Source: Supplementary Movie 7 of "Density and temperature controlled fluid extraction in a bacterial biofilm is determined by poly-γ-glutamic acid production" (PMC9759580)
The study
The authors put a 3 µl drop of B. subtilis on biofilm-promoting MSgg agar, let it dry, and film the first hours of growth through the agar from below. Drying leaves a dense ring of cells at the edge of the drop and a sparser interior. They study movement and physical state inside the young colony.

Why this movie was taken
Fluorescent beads (2 µm in the main text, 1 µm in the methods) were mixed into the bacteria before deposition to act as passive tracers. The strain is probably wild-type NCIB 3610 at 38 °C, though not stated for this movie. Single panel: beads appear red on black, pink circles mark beads located by the tracking software, and yellow lines are their tracks. Long tracks are already drawn in the first frame, so follow the circles, not the lines, to judge movement. Bacteria are not visible, and the colony edge and centre are not labelled. The clock runs from 0 to 89 min, about 1 min per frame; its zero relative to deposition is not given. Scale bar 100 µm.

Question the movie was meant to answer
Do beads in the young colony move, and if so where, when, in what direction and how steadily?

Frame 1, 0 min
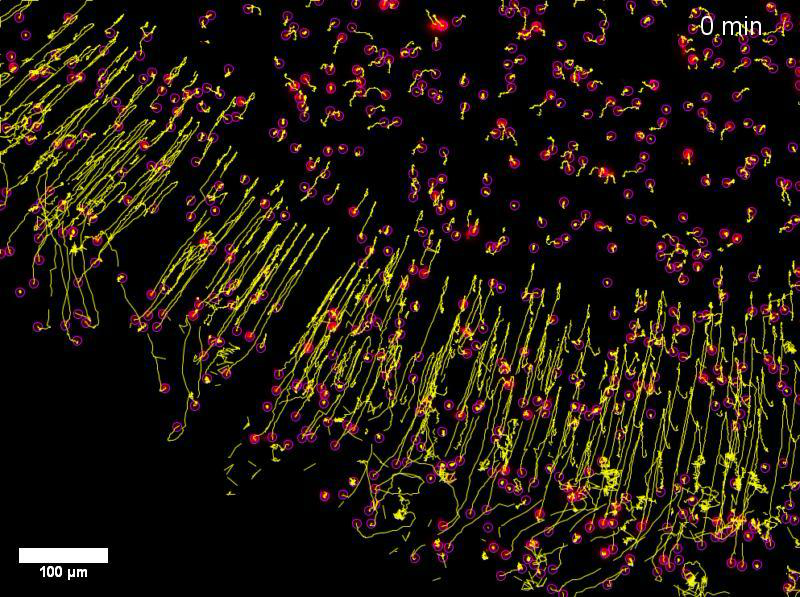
A young *B. subtilis* colony is just starting to grow on MSgg agar, with unseen rod-shaped cells packed densely in a ring at the former drop edge and more sparsely inside it. Growing and dividing cells push on their neighbours, flagellated cells can swim and stir where liquid is available, and secreted matrix can later bind cells together; exopolysaccharide and surfactin can also draw in or spread fluid. The inert beads cannot propel themselves, so they report these forces: shared directional drift would mean bulk transport, erratic wandering would mean local stirring, and stillness would suggest a jammed, bound or undisturbed neighbourhood.

At this instant the beads are spread through a broad arc and the region on its concave side, while the convex side is almost bead-free. That side is probably bare agar beyond the colony, making the concave side the interior. One frame cannot show motion, but the pre-drawn tracks hint at what follows. Long, nearly parallel, roughly radial tracks of 100 µm or more fill the arc, many with their bead at the outer end, suggesting inward transport to come. Interior tracks are short, and tangled ones near the outer margin suggest local stirring. Whether growth, swimming or fluid flow drives this remains open.

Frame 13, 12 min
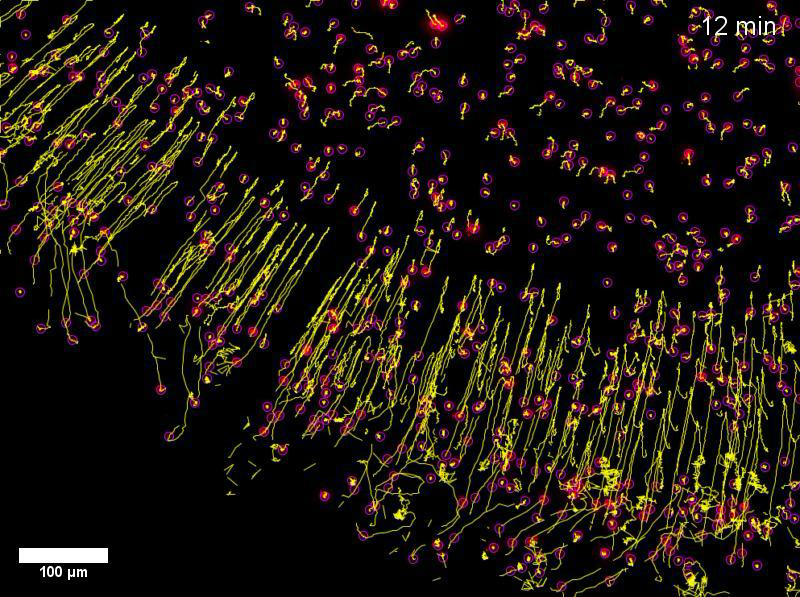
The outer part of the colony's dense rim has begun to move, while the rest holds its place. Several beads just inside the outer margin creep 10-25 µm inward along their tracks in 12 min, roughly 1-2 µm/min, confirming the inward direction suspected earlier. Others near the margin, including several on the outermost protrusions, shift only a few micrometres or wander, so transport is patchy. Most beads along the inner side of the rim and across the interior stay put, with no coordinated drift.

The moving beads are therefore closing on nearly stationary neighbours. Uniform expansion of a growing, tightly packed rim would be expected to displace its inner edge too, so growth alone does not easily explain this pattern. Swimming cells stirring a wetter outer zone, or fluid flowing inward through it, could mobilise beads there first, while cells farther in probably remain jammed or undisturbed. Without visible bacteria, these causes cannot be separated.

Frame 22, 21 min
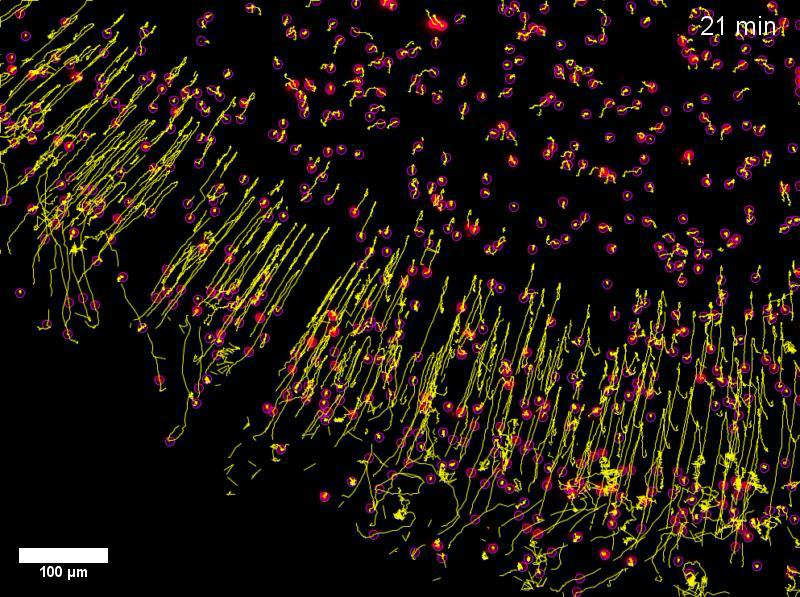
Inward transport continues in the outer part of the rim and is perhaps slightly faster, while the inner rim and interior have not joined it. Many outer beads advance steadily by about 10-35 µm in 9 min, up to roughly 3-4 µm/min. Some beads on the outermost protrusions also retreat toward the colony by 5-20 µm, though others there barely shift.

Several outer beads keep their positions while close neighbours travel past them, so the rim is not sliding as one rigid sheet. The stationary beads are probably stuck to the agar or trapped among packed cells, while the travelling ones sit in looser, wetter material. The persistent shared direction argues against random stirring by swimmers as the sole cause. An inward flow is a better fit, perhaps carrying cells as well, but what drives it is still unknown. Beads on the inner side of the rim show no displacement, so the moving zone has not visibly reached the interior.

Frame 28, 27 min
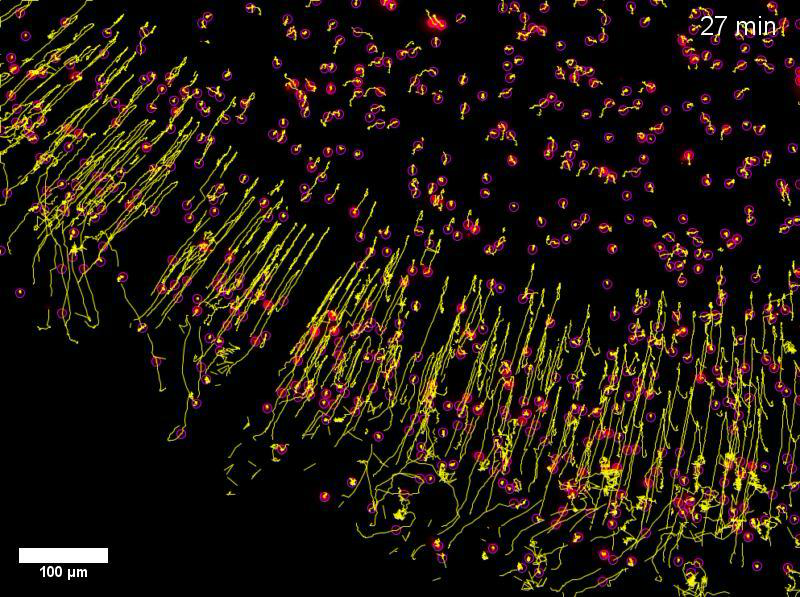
Inward transport in the outer rim has quickened: many beads there advance about 13-21 µm in 6 min, roughly 2-3.5 µm/min against nearer 2 µm/min before. The fastest lie at the colony margin, where a couple run at about 7 µm/min along nearly straight, oblique paths, so much of their travel is along the edge rather than toward the centre. Some isolated beads beyond the rim remain fixed.

Several neighbouring beads travel inward while roughly keeping their spacing, which suggests that they are carried by a shared stream of fluid, or a fluid-rich cell suspension, rather than pushed one by one by swimmers. Some of these travelling beads look blurred, whereas many stationary neighbours stay compact. Perhaps the mobile ones ride higher in the layer, over beads held against the agar, but focus alone cannot prove this.

Beads along the inner rim still hold position, and those in the interior make only micrometre-scale shifts without a shared direction. The stream either has not yet reached them or passes over them, and its driving force remains unresolved.

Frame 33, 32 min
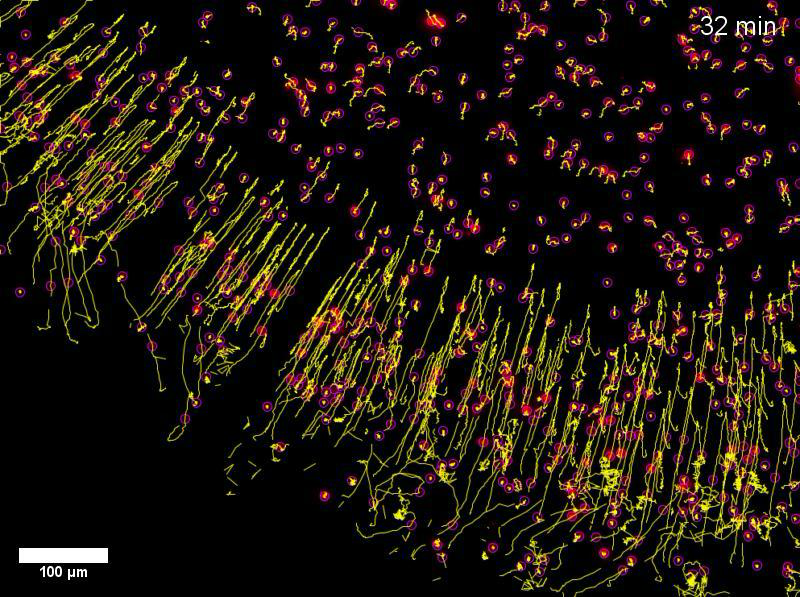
The outer rim continues its inward transport at a steady pace. Many beads there advance about 10-16 µm in 5 min, 2-3 µm/min, so the earlier quickening has levelled off. Travelling beads progress in similar small steps each minute and almost never reverse, which favours a sustained flow over occasional pushes from swimming cells.

Beads on the outermost protrusions also retreat, some by 15-35 µm, so the flow draws material from the very edge of the colony. Several of these take oblique paths, the fastest holding nearly 7 µm/min with less than half of that directed inward. The edge stream therefore seems to be collected sideways before joining the radial flow, perhaps because wet channels run between denser or stuck patches.

The moving zone now reaches several tens of micrometres deeper into the rim than it did 5 min ago, although most inner-rim beads still hold their place and the interior shows no coordinated drift. A lasting osmotic or surface-tension difference could sustain such a flow; inward flow at a *B. subtilis* colony edge has been attributed to a matrix-polymer gradient (PMC4613199). Beads alone cannot identify it here.

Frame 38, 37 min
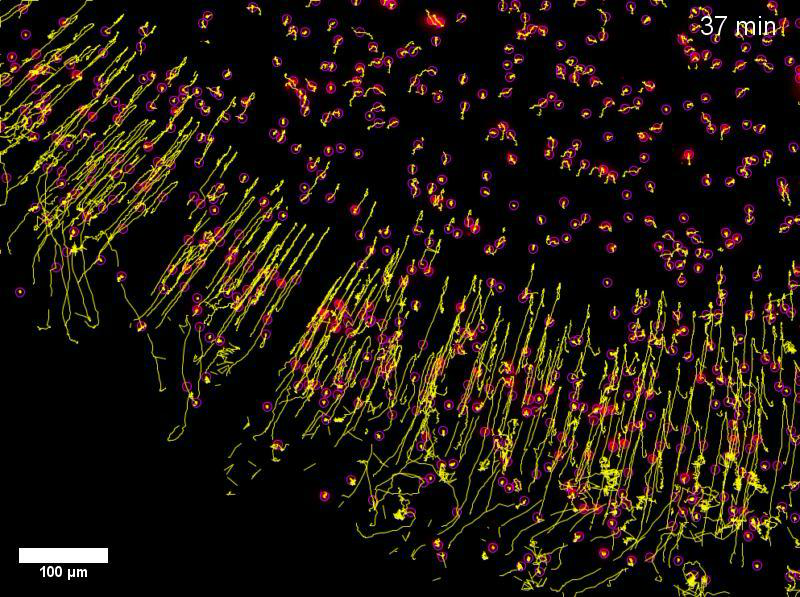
The outer rim is still being carried inward, but most of its travelling beads have slowed slightly, to about 10-13 µm in 5 min (2-2.7 µm/min). At the margin the mobile beads run about twice as fast, 4-6.5 µm/min, several of them obliquely. That difference would fit a stream that is gathered quickly along the edge and then slows as it spreads or enters denser cells.

The protrusions are losing their mobile beads. One has crept inward until it overlaps a bead that has stayed fixed throughout, so a stuck population is being left behind as the loose one drains toward the colony. A flow lasting this long must have its fluid replenished, or the edge would thin. Water drawn up from the agar is a plausible source, perhaps osmotically, but the beads cannot show it.

The stream has begun to recruit beads that were fixed. A bead near the inner side of the rim, still since the start, has moved about 10 µm inward, although the nearest traveller behind it was roughly 50 µm away when it set off; two others farther along the rim have also come loose. Mobilisation therefore spreads inward, in places ahead of the travelling beads, probably because liquid reaches and frees them. A push passed on through the cell layer could do the same. Most inner-rim beads remain still, and the interior shows no shared drift.

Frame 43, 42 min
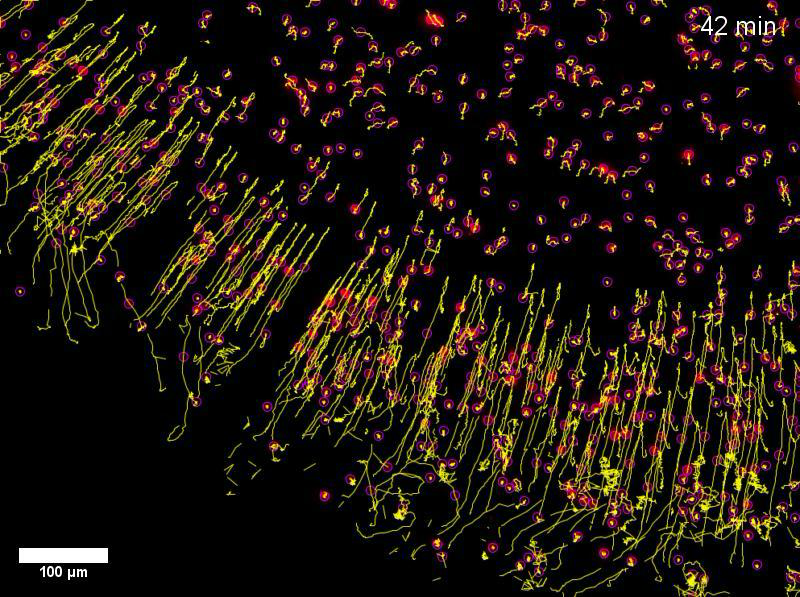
The inward stream still drains the outer rim, and a few beads at the edge clearly outpace those farther in. One bead on a protrusion covers about 28 µm in 5 min (5-6 µm/min), mostly obliquely, and a few other outlying beads about 16-21 µm, whereas most within the rim advance only 11-14 µm. This strengthens the earlier hint that the stream slows as it moves inward. To slow like this, it must deepen, spread or lose fluid into the packed cells, and beads arriving from behind will gain on those ahead.

The mobile bead that had overlapped a stationary one has re-emerged about 25-30 µm beyond it. It was therefore not captured, and it probably passed over or around a bead held against the agar. Passing freely suits a fluid layer better than a solid mass of cells being pushed.

The bead freed near the inner side of the rim keeps travelling at about 2.5 µm/min, and a second one, previously still, has now set off inward by a similar amount, with the nearest traveller some 75 µm away when it started. The mobile zone thus keeps extending inward, while most inner-rim beads stay put and the interior shows no shared drift.

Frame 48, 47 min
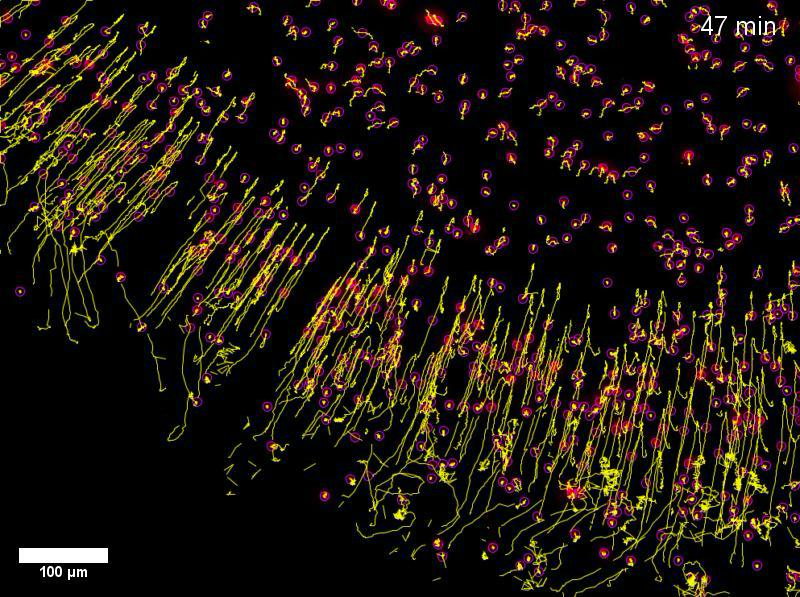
The inward stream keeps its direction: blurred beads partway through the rim advance about 8-14 µm in 5 min (roughly 2 µm/min), still largely holding their spacing. Supply from the edge is thinning, however. Protrusion beads that were retreating have left their earlier positions, so the outer margin now holds mostly fixed beads while the travelling ones lie deeper in the rim. This loss of tracers does not mean the fluid has stopped flowing there.

The outlying bead that slipped past one fixed bead has moved another 25-30 µm, mostly along the edge, and now merges with a second fixed bead, which may hold it. In the outer rim, a few loose blurred beads have drawn together beside a stationary one into a bright clump. They were already approaching over the preceding minutes, so this is a gathering of existing beads, perhaps at a sticky patch or a slow spot in the flow.

Near the inner side of the rim, the two recently freed beads each travel another 14-17 µm inward, as fast as any bead in the rim or faster. Their recruitment shows the stream reaching deeper cells, although most beads there stay fixed and the interior still lacks any shared drift. The driving force remains untested.

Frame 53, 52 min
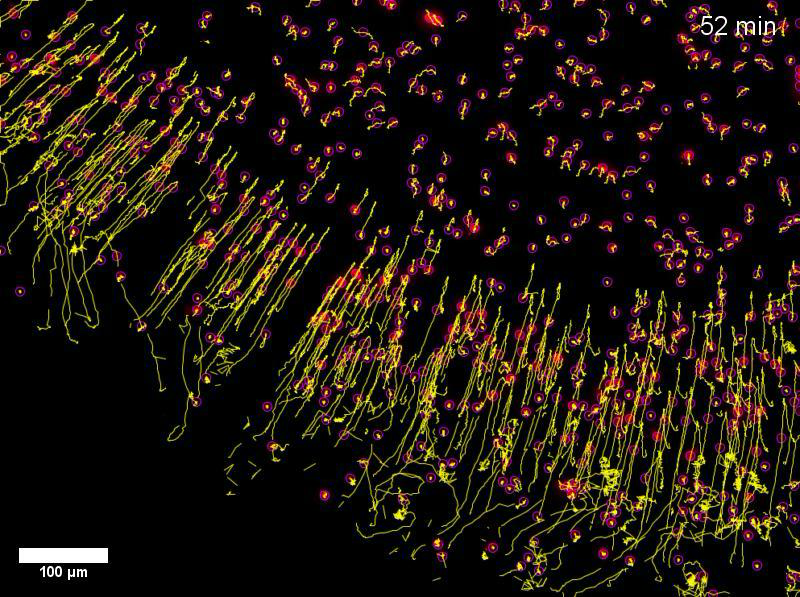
The rim's inward stream persists, now carrying mostly beads already well inside the outer margin. Blurred travellers advance roughly 8-12 µm in 5 min, about 2 µm/min, in small same-direction steps with little change in spacing. This is only slightly slower than before, too small a difference to show that the flow is failing. Beads have now moved from the faster edge into slower parts of the rim, so their position alone could explain it.

The bright clump in the outer rim remains in place while other beads move on, which fits material held against the agar or among packed cells. A few beads also appear briefly at the margin, but too fleetingly to show that the edge supply has revived.

The stream is still freeing beads in its path. The two loosened earlier near the inner rim gain another 11-13 µm, and several others partway through the rim, fixed for most of an hour, have started inward by 3-9 µm. They leave fixed neighbours beside them. A solid mass of growing cells would be expected to carry all of these together, so fluid flowing through or over a denser layer remains the better reading, with its drive unknown. Most inner-rim beads stay still, and interior beads show no common direction.

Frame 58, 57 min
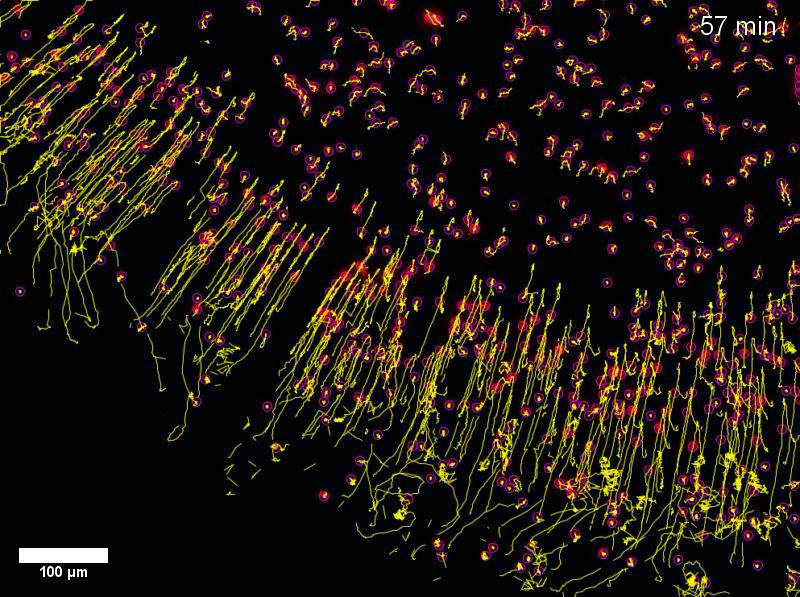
The rim's inward stream continues but is now slow. Blurred travellers partway through the rim advance about 7-10 µm in 5 min, roughly 1.5-2 µm/min, in steps of 1-3 µm that keep their direction and leave the spacing almost unchanged. The gentle slowdown therefore continues, although it still cannot be separated from the beads' deeper position: the drive may be weakening, or the stream may be spreading and meeting more resistance among packed cells.

The clump in the outer rim keeps its place but looks dimmer and looser, with a bead or two separating from it. It may therefore be a loosely held aggregate rather than permanently stuck material, though a focus change could contribute.

Beads fixed until recently continue to join in. Several partway through the rim move 5-8 µm inward, and deeper still, a bead that had not moved since the start makes its first inward shift of about 3 µm. Most margin and inner-rim beads nonetheless remain fixed, and the interior shows no coordinated displacement. The colony still contains a mobile, probably fluid-rich fraction alongside a stationary one, but the boundary between them keeps moving inward. The source of the flow remains unresolved.

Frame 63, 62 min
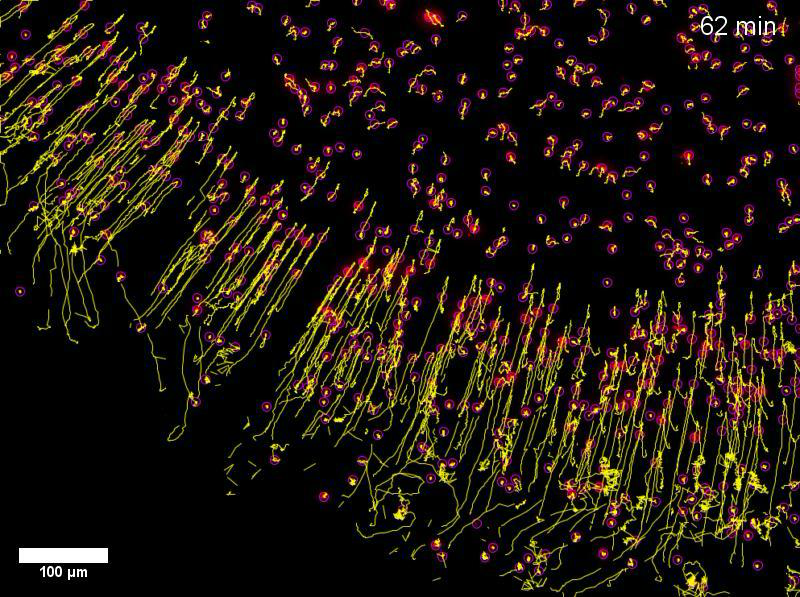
The colony's inward stream is still running but remains weak. Blurred travellers partway through the rim advance about 5-9 µm in 5 min (1-1.7 µm/min), in small, same-direction steps. Neighbouring travellers keep nearly the same spacing, so they still appear to be carried together. The pace is slightly below the last interval, which fits gradual loss of drive or growing resistance deeper in the rim.

The clump in the outer rim has largely come apart. It is still bright for the first couple of minutes, then dims as bead signal appears a few tens of micrometres to the side, without joining a clear inward run. Its loose beads were therefore not firmly stuck. Irregular displacement in an otherwise drained margin suggests local stirring, perhaps by swimming cells, superimposed on the slow radial flow, although focus changes may add to the dimming.

Even while weakening, the stream frees its deepest beads so far. Two inner-rim beads that had held position for most of an hour each move about 5 µm inward, as far as many travellers behind them. Recruitment is selective, because most of their neighbours stay fixed, and the interior beyond still shows no shared movement.

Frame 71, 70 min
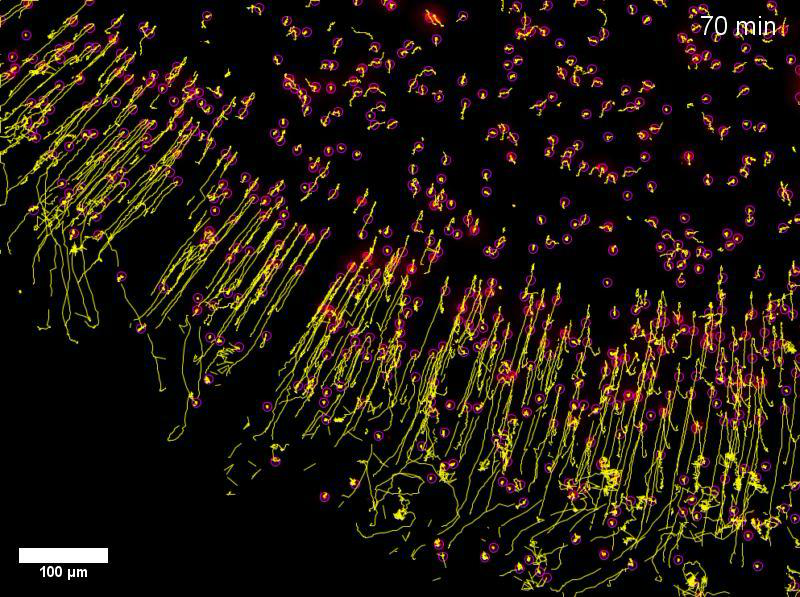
The colony's inward stream is dying down but has not stopped. Blurred travellers partway through the rim advance about 6-10 µm in 8 min, near 1 µm/min compared with 1-1.7 µm/min in the last interval. Leaders nearest the inner rim keep pace with them, gaining about 6 µm on average. Steps are now so small that single-minute displacements are hard to tell from jitter, yet the net direction remains inward and neighbours still keep their spacing.

Because beads at all depths of the rim have slowed to a similar pace, a weakening drive is now more plausible than a barrier met by the leaders alone, though added resistance from growing cells or matrix throughout the rim could contribute. For example, an osmotic or surface-tension difference might be evening out, but the beads cannot test this.

In the outer margin, bead signal from the dispersed clump lingers and shifts irregularly without joining the stream, consistent with weak local stirring. The inner-rim beads freed in the last few minutes continue inward by about 4-9 µm, and one or two more join them. The stream is thus still extending slowly, while interior beads show no common drift.

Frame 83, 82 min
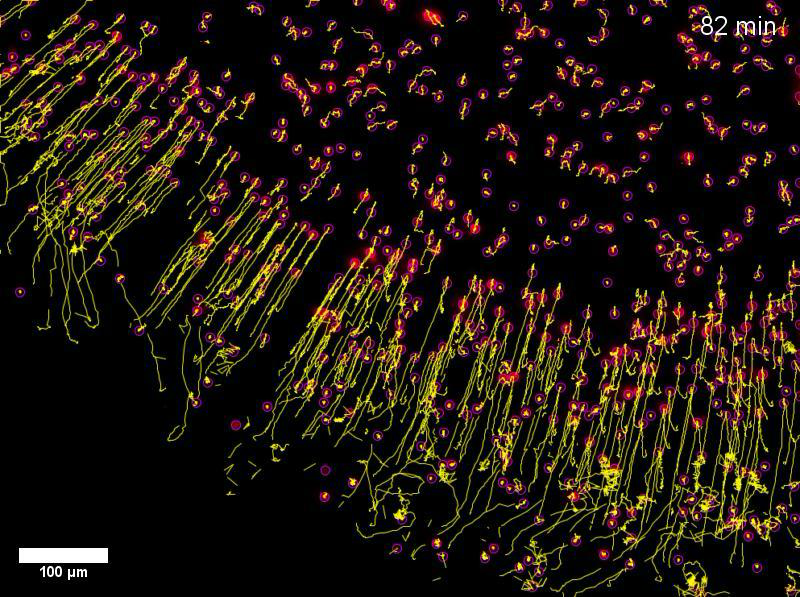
The colony's inward stream has almost run out. Travellers partway through the rim gain only about 4-8 µm in 12 min, around 0.5 µm/min, and some have stopped. Leaders near the inner rim creep on at least as fast, whereas beads left in the outer rim barely move. The stream is therefore fading from its outer source inward, with no collective backflow. Either the force has evened out or growing cells and matrix have stiffened the outer rim first. The beads cannot separate these.

The margin has not frozen with it. From about 73 min, loose beads appear in and just outside the drained edge, at least two or three of them in well-separated places in the same minute. They jump by tens of micrometres between minutes, with no inward heading. Liquid must be present there, probably stirred by swimming cells, and the wet zone seems to extend slightly beyond the edge inferred from the beads, as if the colony front were loosening or starting to spread.

Inner-rim beads freed earlier are still edging inward by a few micrometres, while most of their neighbours and the interior show no shared movement.

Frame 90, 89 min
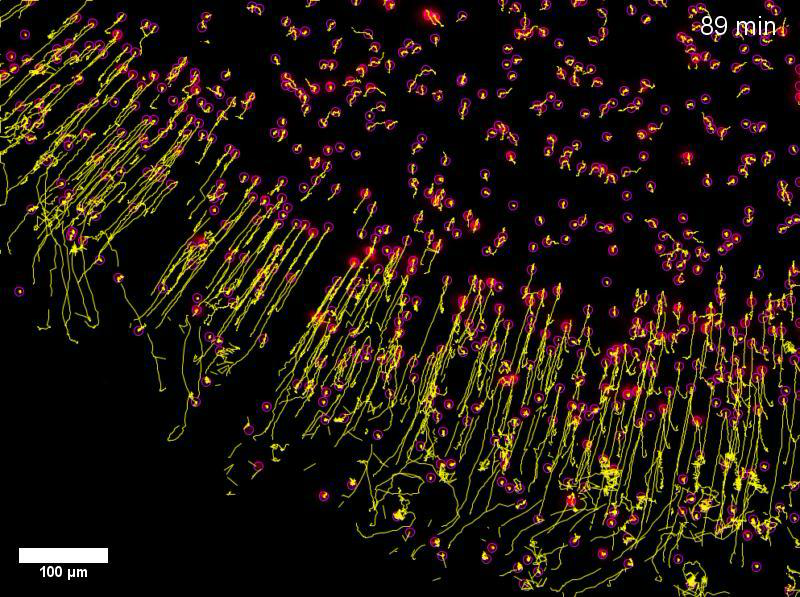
The colony's inward stream has effectively stalled. Travellers partway through the rim shift by only about 0-4 µm in 7 min, close to jitter. Leaders beside the inner rim are the last to stop, still gaining about 2 µm, and there is no collective retreat. A reversed fluid drive would be expected to carry beads back, so the stream has more likely run down, or cells and matrix now hold them.

Just outside the drained edge, liquid is still being stirred. Several blurred beads appear there intermittently, two to four in some minutes, and jump by tens of micrometres with reversals. Beads this size should diffuse only about 10 µm per minute in water, so swimming cells probably push them, although local currents are possible.

Over the recording, bead transport was one-way and steady. It began in the outer rim, spread inward by freeing some inner-rim beads, then faded from the outside in, while erratic motion persisted at the edge. Interior beads never joined it, but they were not motionless: they ended mostly 2-9 µm from where they began, a few about 15 µm, each in its own direction. Dividing cells nudging them would explain that slow, uncoordinated creep. The pattern in the rim favours a fluid stream over growth alone, but its driving force stays untested.

